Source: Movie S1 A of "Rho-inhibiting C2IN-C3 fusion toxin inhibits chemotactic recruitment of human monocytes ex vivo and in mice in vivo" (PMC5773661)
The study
The authors isolate primary monocytes from the blood of healthy donors and test how C2IN-C3lim, a recombinant toxin that modifies the GTPase Rho, a regulator of the actin cytoskeleton, affects their behaviour. One test is a glass microfluidic chip used as a 3D model of extravasation (leaving blood vessels).

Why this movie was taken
It is the control, with untreated monocytes; a companion movie shows toxin-treated cells. Bright-field, single panel, 20× objective, 37 °C. Cells were loaded in the left chamber, whose ceiling is much higher than a cell diameter. The right chamber was loaded with the chemoattractant fMLP (100 nM). Seven parallel microchannels, 5 × 5 µm wide and 100 µm long, join the two. There is no fluorescent marker: numbers and coloured symbols with lines are computer cell tracks, and the meaning of the individual colours is not stated. Images were acquired every 5 s; the printed clock (min:sec) runs from 0:10 to 54:00, about 10 s per distinct frame. Scale bar 50 µm.

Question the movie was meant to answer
How do untreated monocytes behave in the open chamber and at the microchannels when fMLP is on the other side, and how fast, if at all, do they move?

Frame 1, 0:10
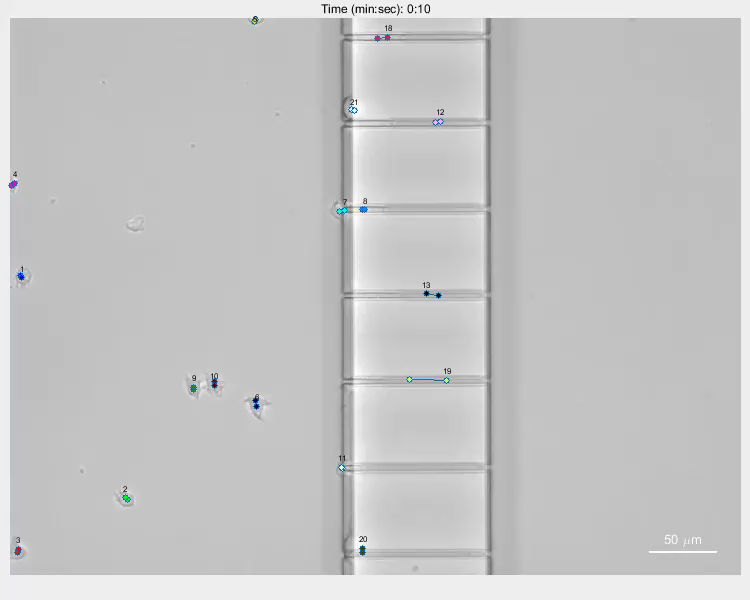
Monocytes leave the blood by crawling over the vessel wall and squeezing through gaps narrower than themselves, and this chip offers both tasks: open floor, then 5 × 5 µm channels leading to fMLP. From other work, fMLP binds Gi-coupled formyl peptide receptors; Rac- and Cdc42-driven actin assembly pushes the front forward, while RhoA, through ROCK and myosin II, contracts and frees the rear. Human monocytes need this Rho pathway far more in dense matrix than on flat surfaces (PMC4848558). These untreated cells show what intact Rho signalling allows, the baseline for the toxin.

At the start, several monocytes on the floor look adherent: cells 6, 9 and 10 extend pointed processes, and an untracked cell has an irregular outline, whereas cells 1 and 2 look rounder. The channels are already in use. The first five each hold a faint cell stretched over roughly 30-45 µm from the entrance, 11 and 20 sit at the sixth and seventh mouths, 7 waits behind 8 at the third, and 21 lies against the wall beside the second. Whether fMLP drew them there or loading flow left them is unknown. No cell is evident in the fMLP chamber. Labels 12, 13 and 19 sit ahead of the bodies they should follow, so 19's nearly 30 µm step is not cell movement.

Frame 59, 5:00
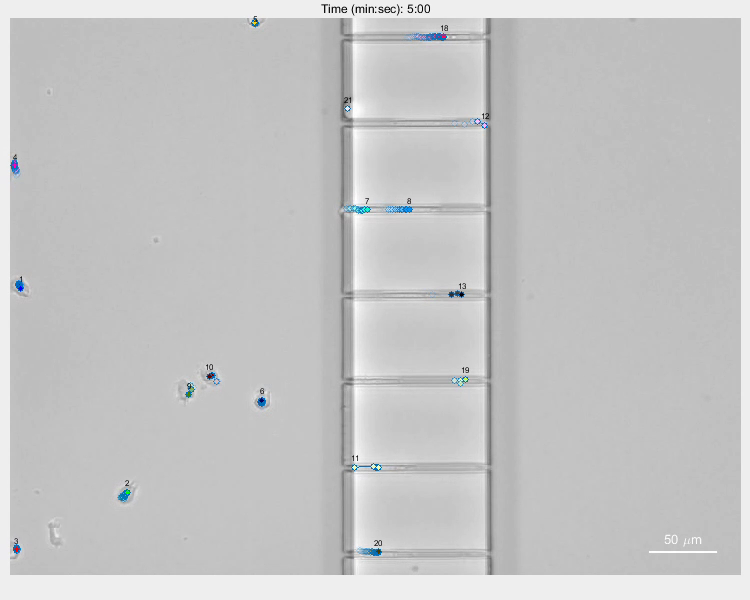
Monocytes inside the channels are now migrating toward fMLP, each at its own pace, while those on the open floor mostly change shape in place. The stretched bodies of 8, 12 and 18 advance at about 8-10 µm/min, probably extending actin at the front and contracting with Rho-ROCK-myosin to bring nucleus and rear along. The cell in the fourth channel (13) starts similarly, then stalls for about two minutes. In the fifth (19), a process reaches forward and is drawn back while the body hardly moves. Cell 11 slips fully into the sixth channel within about three minutes, and 20 enters the seventh more slowly. Such different timing in parallel channels argues against one bulk flow. Cell 12 is still some 25 µm short of its exit, although its label already marks the far end.

Cell 7 waits at the mouth for about two minutes, then goes in as its bulge there disappears. Its nucleus might be the brake, but dendritic-cell nuclei limit passage only below about 3 µm (PMC4796365), so slow polarisation or waiting behind 8 is as likely.

On the floor, cell 6 pulls in its processes and rounds up, 9 and 10 reshape, and cell 4 creeps about 13 µm, not toward the channels. The untracked irregular cell has gone within a minute, so it was probably loosely attached or drifting.

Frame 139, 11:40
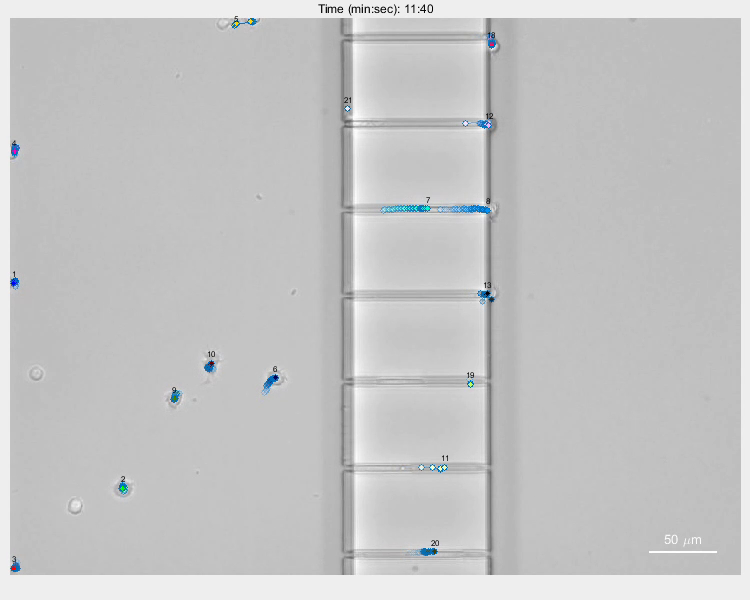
Monocytes are now completing passage. By 11:40, 18 and 12 have rounded up at the fMLP-side mouths and the fronts of 8 and 13 are emerging, so untreated cells can bring the whole body, presumably nucleus included, through 5 × 5 µm. Cell 12 keeps a steady 9-10 µm/min, pushes its front out by about 8:40 and draws its body after it by about 11:00. The first cells out stay at the mouths, perhaps because the gradient flattens there.

Migration is intermittent. Cell 20 barely moves at first, runs at about 8-12 µm/min, then nearly stalls, while 7 and 8 speed up from about 4-6 to 10 µm/min or more after 8:20. The cell in the fifth channel (19) creeps about 18 µm and settles, and the one in the sixth (11) stays parked mid-channel with its front barely shifting; both labels slide on ahead of them. This different timing fits cycles of actin-driven advance and Rho-ROCK contraction better than a shared flow. A new entry also begins: the cell waiting against the wall beside the second channel (21) pushes into it from about 10:00 and reaches nearly 30 µm inside.

On the floor, cell 6 crawls about 20 µm, mostly parallel to the wall, and 9 rounds up. Loose cells and a clump drift the same way as cell 6 at tens of µm/min, so flow might bias it.

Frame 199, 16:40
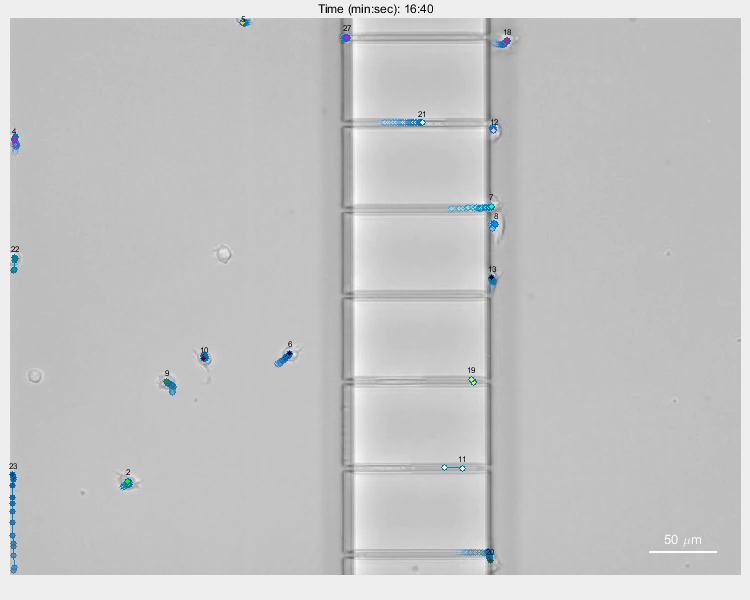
More monocytes are completing passage, and their pace fits stop-and-go contraction cycles. Cell 7 crawls at about 6-10 µm/min, surges to roughly 20 µm/min around 14:10-15:00, just after cell 8 has cleared their shared exit, then slows at the mouth. This supports crowding as one brake, though pushing fluid ahead or a chance burst could also explain it. Cell 20 accelerates from about 6 to 17 µm/min and pushes out a process, then its body. Cell 21, which had waited against the wall, advances through the second channel at about 7-13 µm/min. In contrast, the cells in the fifth and sixth channels (19 and 11) stay parked throughout, stretched but not progressing, in channels of the same size; their labels creep along empty channel ahead of them.

A small rounded cell (27) appears at the mouth of the now empty first channel at about 12:40, within one 10 s step, so flow probably delivered it. It stays there without entering.

Beyond the exits, cells 8 and 13 crawl about 10 µm along the wall toward each other while 18 heads into the chamber, so adhesion and local cues, not common flow, probably steer them.

On the floor, cell 6 turns partly toward the channels (about 4 µm/min), whereas 9 and 10 move slightly away, 10 trailing a still-attached tail.

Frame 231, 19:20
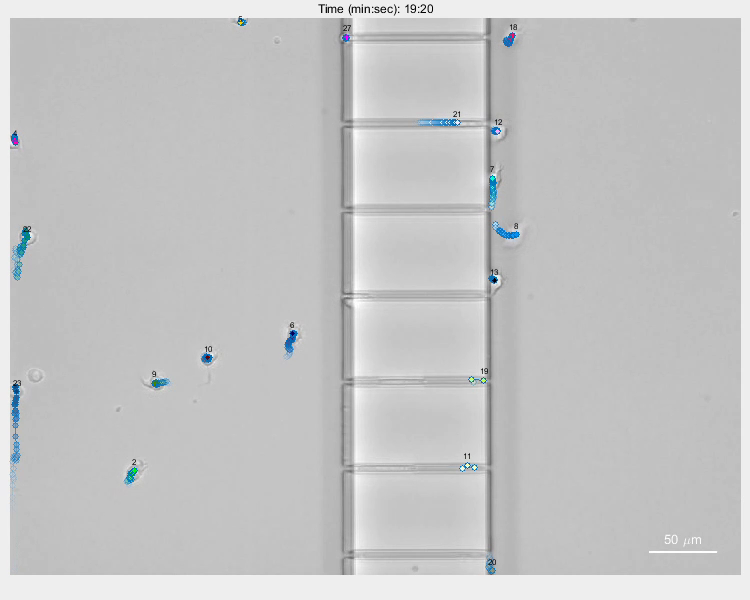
Transmigrated monocytes are now crawling independently beyond the channels. Cell 7 leaves its exit and follows the wall for about 20 µm (roughly 8 µm/min). Cell 8, from the same exit, first stays put, then spreads a broad front and moves into the fMLP chamber at about 10 µm/min after 18:30. Their divergence fits actin-driven crawling steered by local adhesion or contact, though no molecule is visible. In the second channel, cell 21 keeps a similar pace (about 9 µm/min).

A loose, rounded monocyte reaches the fourth channel at about 60-100 µm/min, far too fast for crawling, so flow probably carried it there. It waits briefly at the mouth and is elongated inside by 19:20; suction may have helped it deform and enter, so arrival alone is not evidence of chemotaxis.

On the floor, cell 2 polarises and creeps about 8 µm, 9 extends a process away from the channels and follows it, and 6 turns back parallel to the wall, so its earlier turn toward them did not last.

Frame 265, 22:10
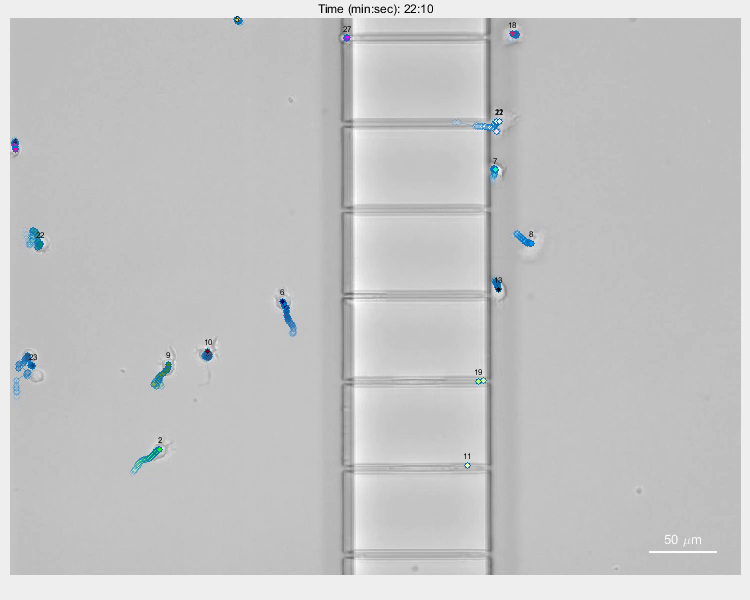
Monocytes on the open floor now crawl persistently, so adhesion and polarity there have become productive, and cells parked in the channels start moving at nearly the same time. The cell in the sixth channel (11), static for about 15 minutes, sets off around 20:00 and reaches roughly 15 µm/min; the one in the fifth (19) restarts at about 5 µm/min. A shared change, such as more chemoattractant or warmth, could have released both groups, but the coincidence may be chance. The flow-delivered cell in the fourth channel also creeps forward, about 11 µm.

Cell 2 holds a forward process and, after a slow first minute, moves about 10 µm/min obliquely toward the channels. Cell 9 abandons its process pointing away, rounds up and repolarises, then runs roughly 15 µm in the last minute, also toward them. That reversal fits Rac-driven protrusion and Rho-ROCK contraction swapping ends. Cell 10 sends out a new process but its body stays, perhaps held by its attached tail. Cell 6 moves parallel to the wall and slightly away (about 9 µm/min), so a shared chemotactic response is not established.

Cell 21 keeps its pace to the exit, although its label jumps ahead, and meets cell 12. Their bodies are hard to separate, though a process reaches into the fMLP chamber. Beyond the exits, 7 and 8 slow to about 2 and 5 µm/min.

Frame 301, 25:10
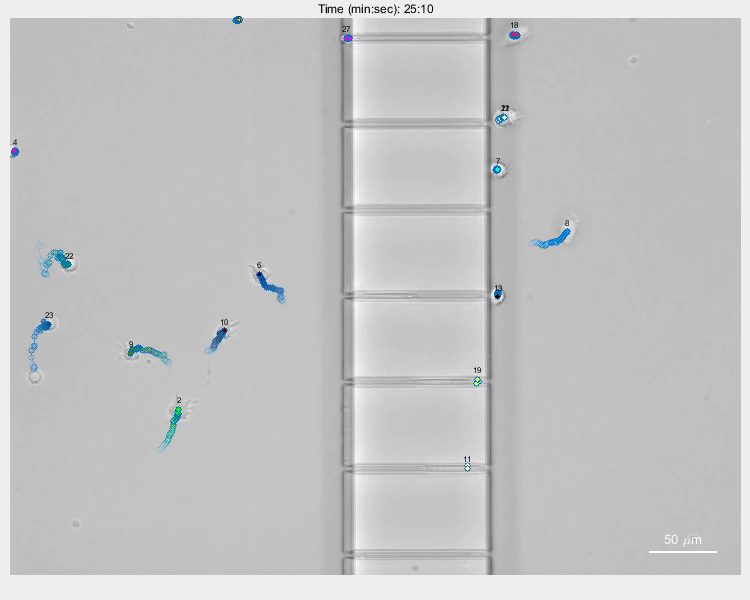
Monocytes on the open floor keep crawling persistently but without a shared direction. Cell 2 holds its splayed front and advances about 10 µm/min, now mostly parallel to the wall. Cell 9 turns after about 23:10 and follows a new process away from the channels at roughly 14 µm/min, so its run toward them did not last; cell 6 also veers away (about 9 µm/min). This resembles fMLP-stimulated or spontaneous motility more than chemotaxis, perhaps because little gradient reaches the floor.

Cell 10 finally moves its body, about 22 µm, leaving a thin strand behind. Rear release probably freed it, a step usually attributed to Rho-ROCK-myosin contraction. Tracks 22 and 23 follow rounded bodies with abrupt jumps, so drift or relinking is likelier than crawling.

Inside the channels, all three remaining cells advance toward fMLP: the one in the fourth at about 7 µm/min, the one in the fifth (19) at about 5, and the one in the sixth (11) faster, until it pauses just short of its exit after about 24:00. Confinement thus keeps a common heading that the floor cells lack. Beyond the exits, cell 8 recovers to about 9 µm/min into the fMLP chamber, whereas rounded 7 and 13 barely move. Cell 21's track clears the channel but overlaps 12.

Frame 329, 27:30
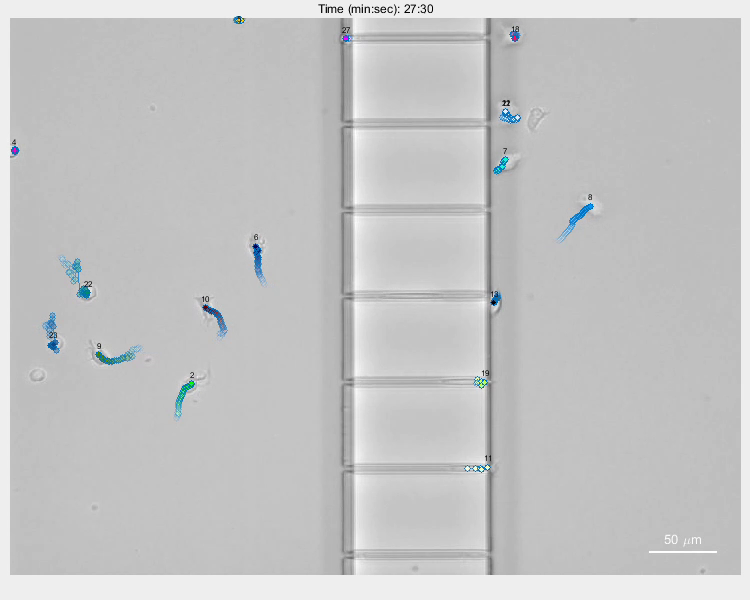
Monocytes past the channels are mobilising again, each on its own schedule. The overlapping pair at the second exit separates: one cell extends a process around 25:50, then its now-untracked body crawls about 20 µm into the fMLP chamber while the other stays, so the pair was indeed two cells. Cell 7, still rounded, pushes out a process near 26:20 and then moves about 9 µm, as expected if actin protrusion precedes traction. Cell 8 continues at about 11 µm/min; 13 stays against the wall.

The cells still in the channels are also closing on the fMLP side. After its two-minute pause, 11 pokes a process out of the sixth exit by about 26:50, with the body still behind it in the channel. Cell 19 nears its own exit at about 7 µm/min, and the cell in the fourth channel advances another 18 µm or so at about 8.

On the floor, 2, 6, 9 and 10 average about 9-10 µm/min without a common heading: 2 turns toward the channels, 9 pauses and then continues away, and 10 also veers away. The strand 10 left stays put, then fades, consistent with shed membrane. Rounded 22 and 23 shift together between 26:20 and 26:50 while the crawlers do not, strengthening drift for these two.

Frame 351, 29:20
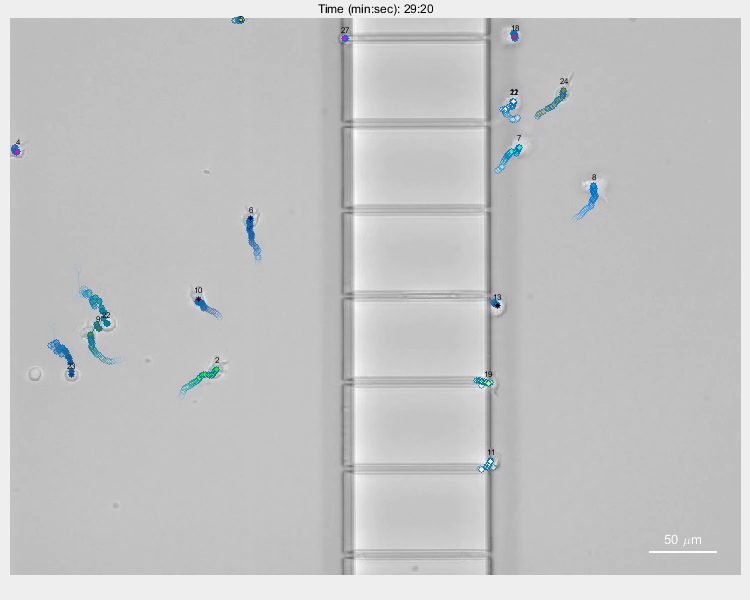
Two more monocytes are finishing transit. At the sixth exit the process of 11 broadens from about 28:00 and its body follows; 19 shows its front at the fifth exit from about 28:00 and spreads it along the wall by 29:00. Both had been parked mid-channel until about 20:00, so their long stay was one prolonged halt followed by a crossing of about eight minutes, not slow crawling throughout. The cell in the fourth channel keeps a steady 7-8 µm/min and gains about 14 µm, which supports active migration, though flow could help.

Past the channels, the cell that left the paired exit, now tracked as 24, keeps a narrow leading process and crawls at about 15 µm/min. Cell 7 follows its own process (about 8 µm/min), and broad-fronted 8 turns parallel to the wall, while 13 stays put.

On the floor, cell 2 runs toward the channels (about 12 µm/min), and 6 still follows the wall. Cell 10 extends a long process, then retracts it and slows to 5 µm/min, a protrusion that probably failed to anchor. Cell 9 turns and meets rounded 22, but 22 and 23 shift together by about 25 µm, so drift probably contributed to this encounter.

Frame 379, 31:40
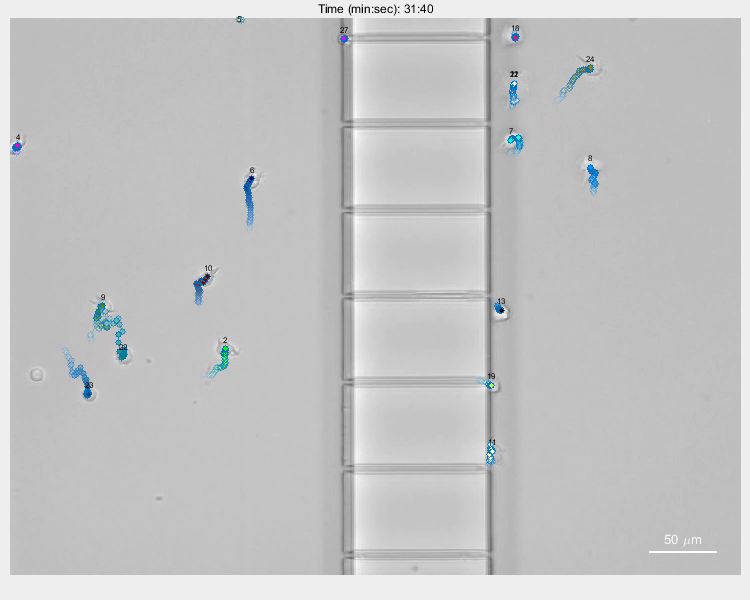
Monocytes that have passed the channels are now dispersing without a shared heading. The cell at exit 19 bulges further out as a rounded body but stays at the mouth, while 11 moves about 8 µm along the wall. Cell 24 turns deeper into the fMLP chamber (about 11 µm/min), and broad-fronted 8 slows to about 6. Cell 7 stalls and curls back toward the wall, and 13 edges slightly off it. The cell in the fourth channel keeps its pace until about 30:00, then nearly stops about 15 µm short of its exit, close to where 13 sits; whether 13 holds it back is unknown.

On the open floor, cell 6 follows the wall at about 13 µm/min. Cell 10 pushes out a process that seems to anchor this time: after 31:10 its body follows, obliquely toward the channels. Cell 2 turns from the channels to parallel, so steering probably remains local.

Cell 9 separates from 22 and moves the opposite way, so their contact was brief. Rounded 22 and 23 shift together by about 10 µm at 30:30–30:50 while crawlers and another round cell do not, which fits drift of weakly attached cells.

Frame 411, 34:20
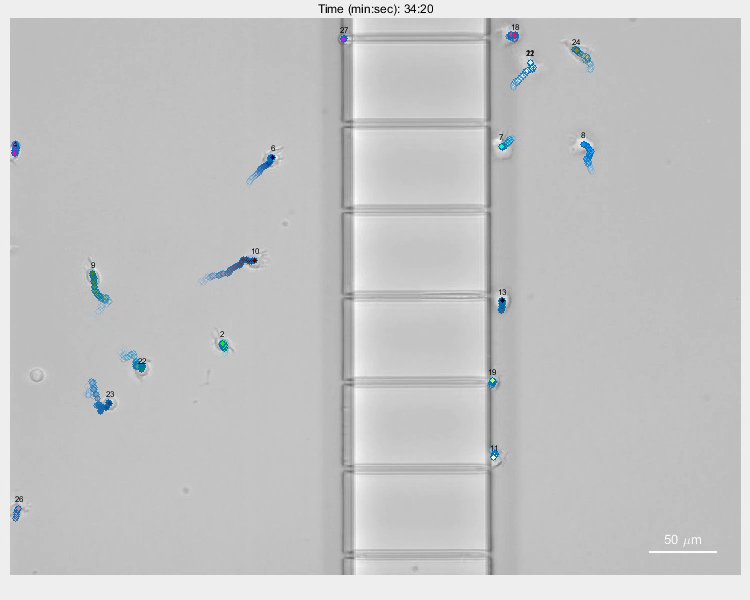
Two crawling monocytes now head toward the channels while their neighbours do not. Cell 10 keeps the process that anchored earlier and follows it about 37 µm (roughly 14 µm/min), and 6 turns obliquely the same way at about 8. This could be chemotaxis, but a loose speck and rounded 22 and 23 also shift about 15-20 µm toward the channels, so weak flow may bias headings. Cell 10 outpaces that drift behind a leading process, so it is probably crawling actively.

Cell 9 pauses, repolarises, then after 33:30 runs along the wall direction at nearly 20 µm/min. Cell 2 rounds up, extends a process toward the channels and withdraws it. A faint strand stays on its earlier path, probably shed membrane.

Past the channels, a cell of the former pair (overlapping 12/21 labels) leaves the wall at about 7 µm/min. Cell 24 turns back, 8 advances parallel to the wall, and 7 returns toward it. Cell 11 extends a process into the chamber, but 19 remains at its mouth.

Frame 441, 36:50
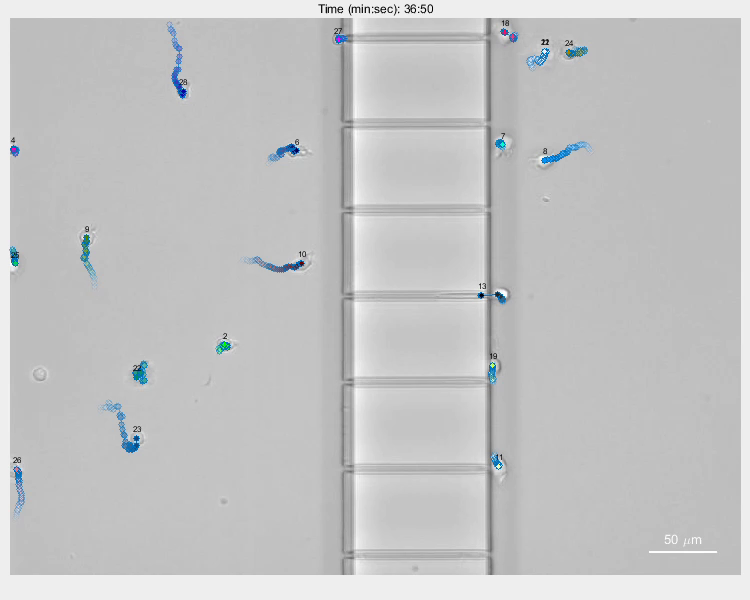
Rounded monocyte 22 now attaches to the floor: by 34:50 it has flattened into a thin, broad skirt, probably integrin-anchored actin spreading, and it stays put. Rounded 23, which used to shift with it, slides about 33 µm along the wall direction between 34:50 and 36:00. Newcomer 28 travels the same way at about 25-30 µm/min, and both then slow, so shared drift is likely.

Cells 9 and 26 crawl the opposite way behind leading processes (about 10-12 µm/min), so they are moving actively. Cells 10 and 6 keep approaching the channels (about 14 and 7 µm/min), but a loose speck drifts similarly toward them, so chemotaxis remains unproven.

The cell in the fourth channel, halted since about 30:00, moves again after about 34:30 and brings its front to the exit near 36:00, although 13's body has shifted back to that very mouth. Simple blocking by 13 therefore explains its halt poorly. Track 13 then jumps onto the arriving cell; 13 itself does not re-enter. Beyond the exits, 8 reverses toward the wall at about 12 µm/min, 19 leaves its mouth along the wall, and 24 stays nearly in place.

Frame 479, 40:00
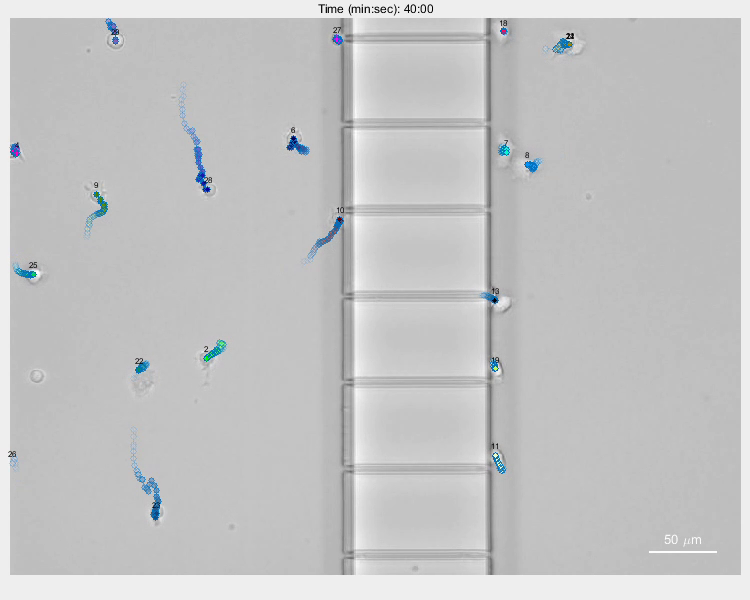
A floor monocyte has now crawled to the channel wall. Cell 10 keeps its leading process and covers about 40 µm at 13 µm/min, reaching the wall close to the third channel's mouth, with no entry yet. Its path leans opposite to the drift of rounded 28 and 23, which strengthens active crawling over passive transport. Those two advance together in bursts (37:20–38:30, 38:50–39:30) and pause together, as shared flow predicts; rounded newcomer 29 follows the same heading.

Chemotaxis remains unproven: cell 6, nearer the channels, reverses after about 39:00 behind a process pointing away. Cell 2 follows its own such process for about 15 µm after 38:50, and 9 curves toward the channels, then back parallel. Cell 22 stays anchored by its flattened skirt.

At the fourth exit, the slow cell now squeezes out: its rear travels through the last part of the channel at about 11 µm/min, and by 40:00 little more than a tail remains inside. Its body merges with that of 13 at the mouth, so the two outlines cannot yet be separated. Cell 8 slows beside 7, and 11 elongates along the wall.

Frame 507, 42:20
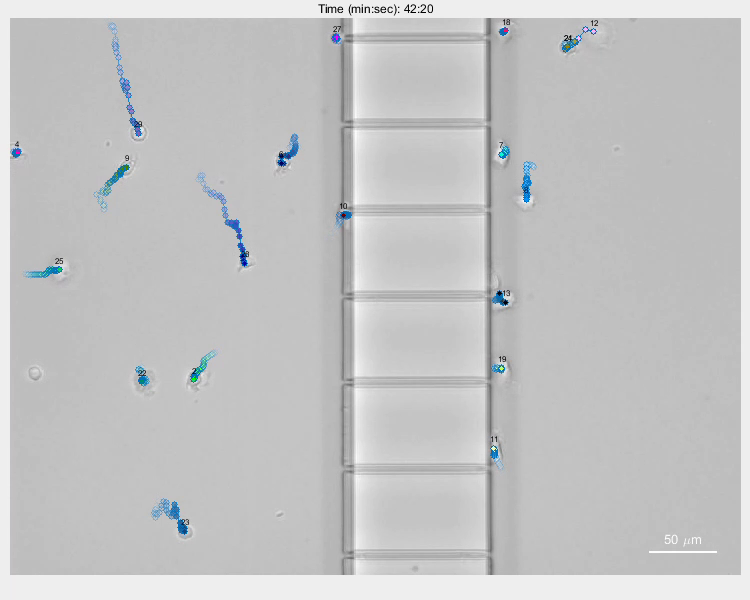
Two ways of moving now separate clearly on the open floor: drift in shared bursts and self-driven crawling. Rounded 28, 29 and 23 all nearly stop around 41:10-41:30, then shift together by 41:50, 28 at roughly 60 µm/min. Cell 28 has put out irregular processes since about 40:50, yet is still carried along, so its actin protrusions probably have not gained firm adhesion, unlike those of anchored 22.

Cell 9 follows a long process at about 12 µm/min, obliquely toward the channels and against that drift, so it is crawling actively. Cell 2 (about 7 µm/min) and cell 6 (about 8) follow processes partly away from the channels, again without a shared heading.

Cell 10 slows to a few micrometres at the third channel's mouth, perhaps probing the opening; full entry is not visible.

The fourth channel is empty by about 41:00, so its slow cell has needed some 22 minutes from entry to exit. A faint outline that extends along the wall beside 13 by 42:20 is probably this cell beginning to move away. Beyond the other exits, 8 leaves 7 and follows the wall at about 10 µm/min.

